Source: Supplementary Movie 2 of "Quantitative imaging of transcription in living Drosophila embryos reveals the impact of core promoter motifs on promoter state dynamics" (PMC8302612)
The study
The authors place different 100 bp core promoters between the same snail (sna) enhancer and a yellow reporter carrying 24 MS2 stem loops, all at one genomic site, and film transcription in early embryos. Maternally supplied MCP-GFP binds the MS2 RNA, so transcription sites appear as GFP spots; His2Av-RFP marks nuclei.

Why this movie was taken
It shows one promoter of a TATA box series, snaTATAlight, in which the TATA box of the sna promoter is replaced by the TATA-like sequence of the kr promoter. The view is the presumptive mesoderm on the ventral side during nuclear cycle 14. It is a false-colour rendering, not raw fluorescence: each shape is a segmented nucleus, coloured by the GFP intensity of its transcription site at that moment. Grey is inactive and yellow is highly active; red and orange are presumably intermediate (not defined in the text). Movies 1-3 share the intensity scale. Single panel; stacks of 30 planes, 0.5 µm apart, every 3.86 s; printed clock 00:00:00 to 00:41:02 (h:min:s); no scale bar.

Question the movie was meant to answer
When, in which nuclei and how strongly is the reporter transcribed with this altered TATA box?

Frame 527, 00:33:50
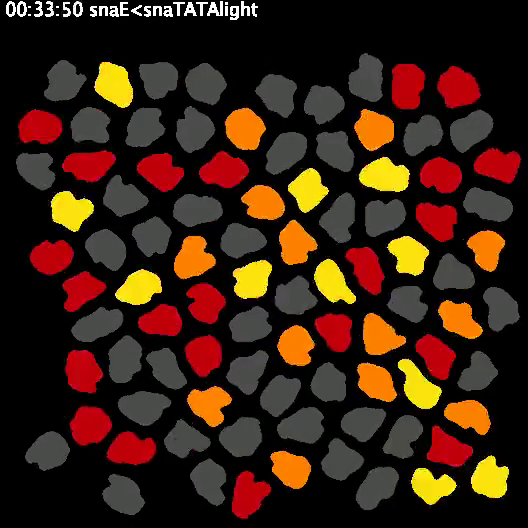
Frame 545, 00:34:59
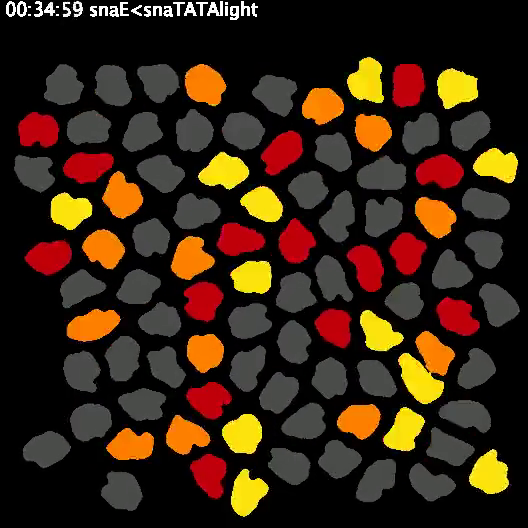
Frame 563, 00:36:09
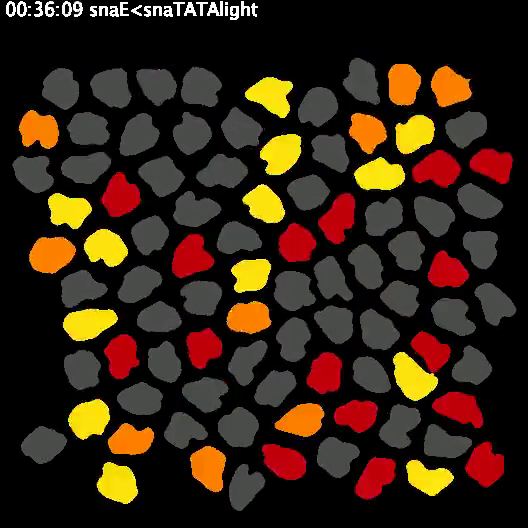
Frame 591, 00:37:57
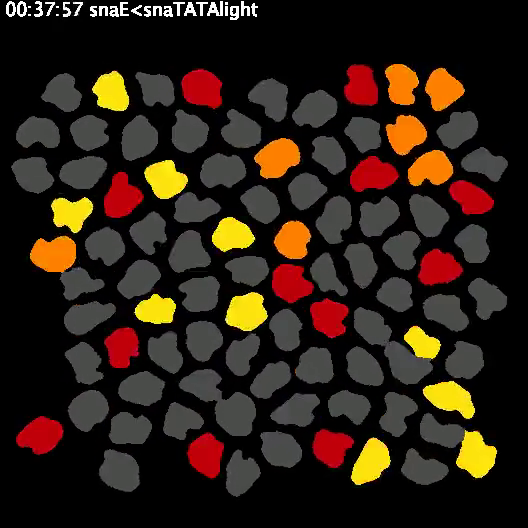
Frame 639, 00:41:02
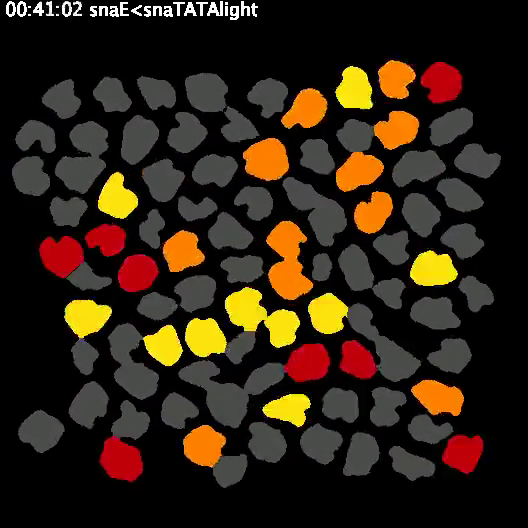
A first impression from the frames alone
The tissue starts to contract along one axis at about 34 min, when firing begins to decline. By eye on the contact sheets, the distance between the top-left nucleus and a bottom-left nucleus is nearly constant from about 20 to 34 min. It then shrinks progressively, by roughly a tenth or slightly more, by 41:02. The top-left nuclei move down while the bottom-left ones move up, so simple stage drift does not explain it. The right side shortens less, and the left-right width changes by only a few percent. Known biology: presumptive mesoderm narrows along the dorsoventral axis when ventral furrow cells constrict, usually at the end of cellularization. Inference: this may be an early phase of that convergence. It would squeeze nuclei to different depths and could explain the mosaic of small and large outlines, the fusing outlines and part of the lost signal. The notes describe the decline and the shrinking outlines but not this tissue movement. The onset looks early for furrowing, which is a reason to check it.

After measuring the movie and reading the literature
Tissue narrows late, probably before the fly embryo folds
In the last seven to eight minutes of this movie the sheet of nuclei on the belly of one fly embryo narrows by about a tenth from side to side, probably the well-known start of the fold that turns the future muscle tissue inward, although the movie ends before any fold is seen.

What cannot be shown comes first. This rendering has no membranes, myosin or depth, and it ends before any fold. That cells are constricting is therefore an inference; the movement of nuclei is what is seen.

The fly mesoderm folds inward along the ventral midline at the end of nuclear cycle 14. The first reader suspected that this reporter movie catches the start. The movement is real: 91 of 93 tracked outlines give a field whose height is steady from about 20 to 32 min and then falls, reaching 0.89 of its 20-min value at 41:02. Top rows move down while bottom rows move up, so drift is excluded. Details need correcting. The middle shortens more than the edges, the left exceeds the right by only 2.8 points, and width also falls by about 6% after 34 min.

In 4 of 5 sibling movies the tissue narrows in the same direction, and in 3 of 3 raw ones a horizontal furrow follows. These include other promoters and an RNAi control, so a special effect of this TATA box is unlikely.

Several measurements speak against a simple match. The sna movie widens at the same clock time and then shortens by under 2%. In the main movie the contraction slows after 38 min, becomes isotropic, and starts 5-11 min earlier than in the raw movies, which accelerate into the fold. Nuclei near the midline do not elongate consistently, and merging outlines may distort the last two minutes. I therefore put early furrow formation at about 0.85, for this one embryo.

The active fraction falls from about 0.46 to 0.32, but its onset interval is 27-39 min, so no order of events can be claimed. The loss lies in nuclei whose outlines end small (to 0.00), while those that end large rise to about 0.6. Sinking, overlap or spots assigned to neighbours (2D assignment) could produce this; the groups were defined by final size, so it is only a lead.

The paper uses the gastrulation furrow as its reference and focuses on the first 30 min; Figures 1 and 3 stop at about 33 min. Figures 2 and 4-6 were not opened. Contraction before the furrow is established gastrulation biology; the nearest paper opened, PMC9183233, already follows transcription through it. What remains is a caution: read signal after about 33 min in this movie with care.

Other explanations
1. Stage drift or in-plane rotation: excluded, top and bottom move in opposite directions and shear is small.
2. Magnification, focus or z change: would be isotropic and field-wide; yy starts about 2 min before xx and strain peaks centrally. But 37-41 min is isotropic, so part of that late phase may be this. As the main cause, about 0.06.
3. Embryo roll or tilt of a curved surface under projection: roll should mainly translate and compress one side; the strain profile is roughly symmetrical. No z data to exclude it. About 0.06.
4. Centroid bias from merging outlines: merging is visible at about 39-41 min, later than the onset, and patch correlation on the same outlines agrees, though it is not independent of the segmentation. As the whole cause, about 0.03.
5. For the loss of signal, undecided: true shutdown; spots lost or re-assigned as nuclei sink or overlap; bleaching. The third of outlines that end smallest goes from about 0.46 active to 0.00; the third that ends largest rises from about 0.46 to 0.56-0.63. A uniform shutdown or bleaching does not predict this split. The groups were picked by final size, and active outlines are drawn 2-6% larger within the same nucleus.

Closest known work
Nearest: PMC9183233 (opened), live MS2 with His2Av-RFP through gastrulation. Same: transcription and tissue movement in one embryo; apical constriction of ventral mesoderm begins midway through nc14 and leads to convergence at the midline. Differs: mesectoderm enhancers, which rise at gastrulation; z movement did not explain that rise. Left as new after it: only a strain measurement of this movie and an unexplained split of signal by outline size.
PMC8896829 (opened): early apical-constriction 'priming' stage before fast invagination; no transcription.
PMC9187723 (opened): apical contraction drives the furrow, with greater strain along DV; mesoderm nuclei move basally; no transcription.
PMC7054018 (opened): review; only three passages read.
PMC3774731, PMC8284804 (openings of abstracts only): constriction before the furrow.

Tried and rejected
Drift, in-plane rotation, pure magnification. Edge-led contraction: the middle contracts most. Strong left bias: 2.8 points. Firing decline timed to contraction onset: interval 27-39 min. AP elongation of midline nuclei: tested and not found consistently. GFP spot counts in raw movies fall from about 133 to 102 (sna+INR, 40-42 to 44-46 min) and 78 to 66 (kr, 40-42 to 46-48 min), but overlap, depth and exit from the field were not separated. snaTATAmut activity does not fall during its contraction (0.06-0.09), though too few nuclei fire for a test. Fit windows for the raw-movie hinges were chosen by me. White-RNAi times were rescaled to its printed clock (801 = 40:32). Checks (no output) and 16 (library error) were rerun as 12 and 18.

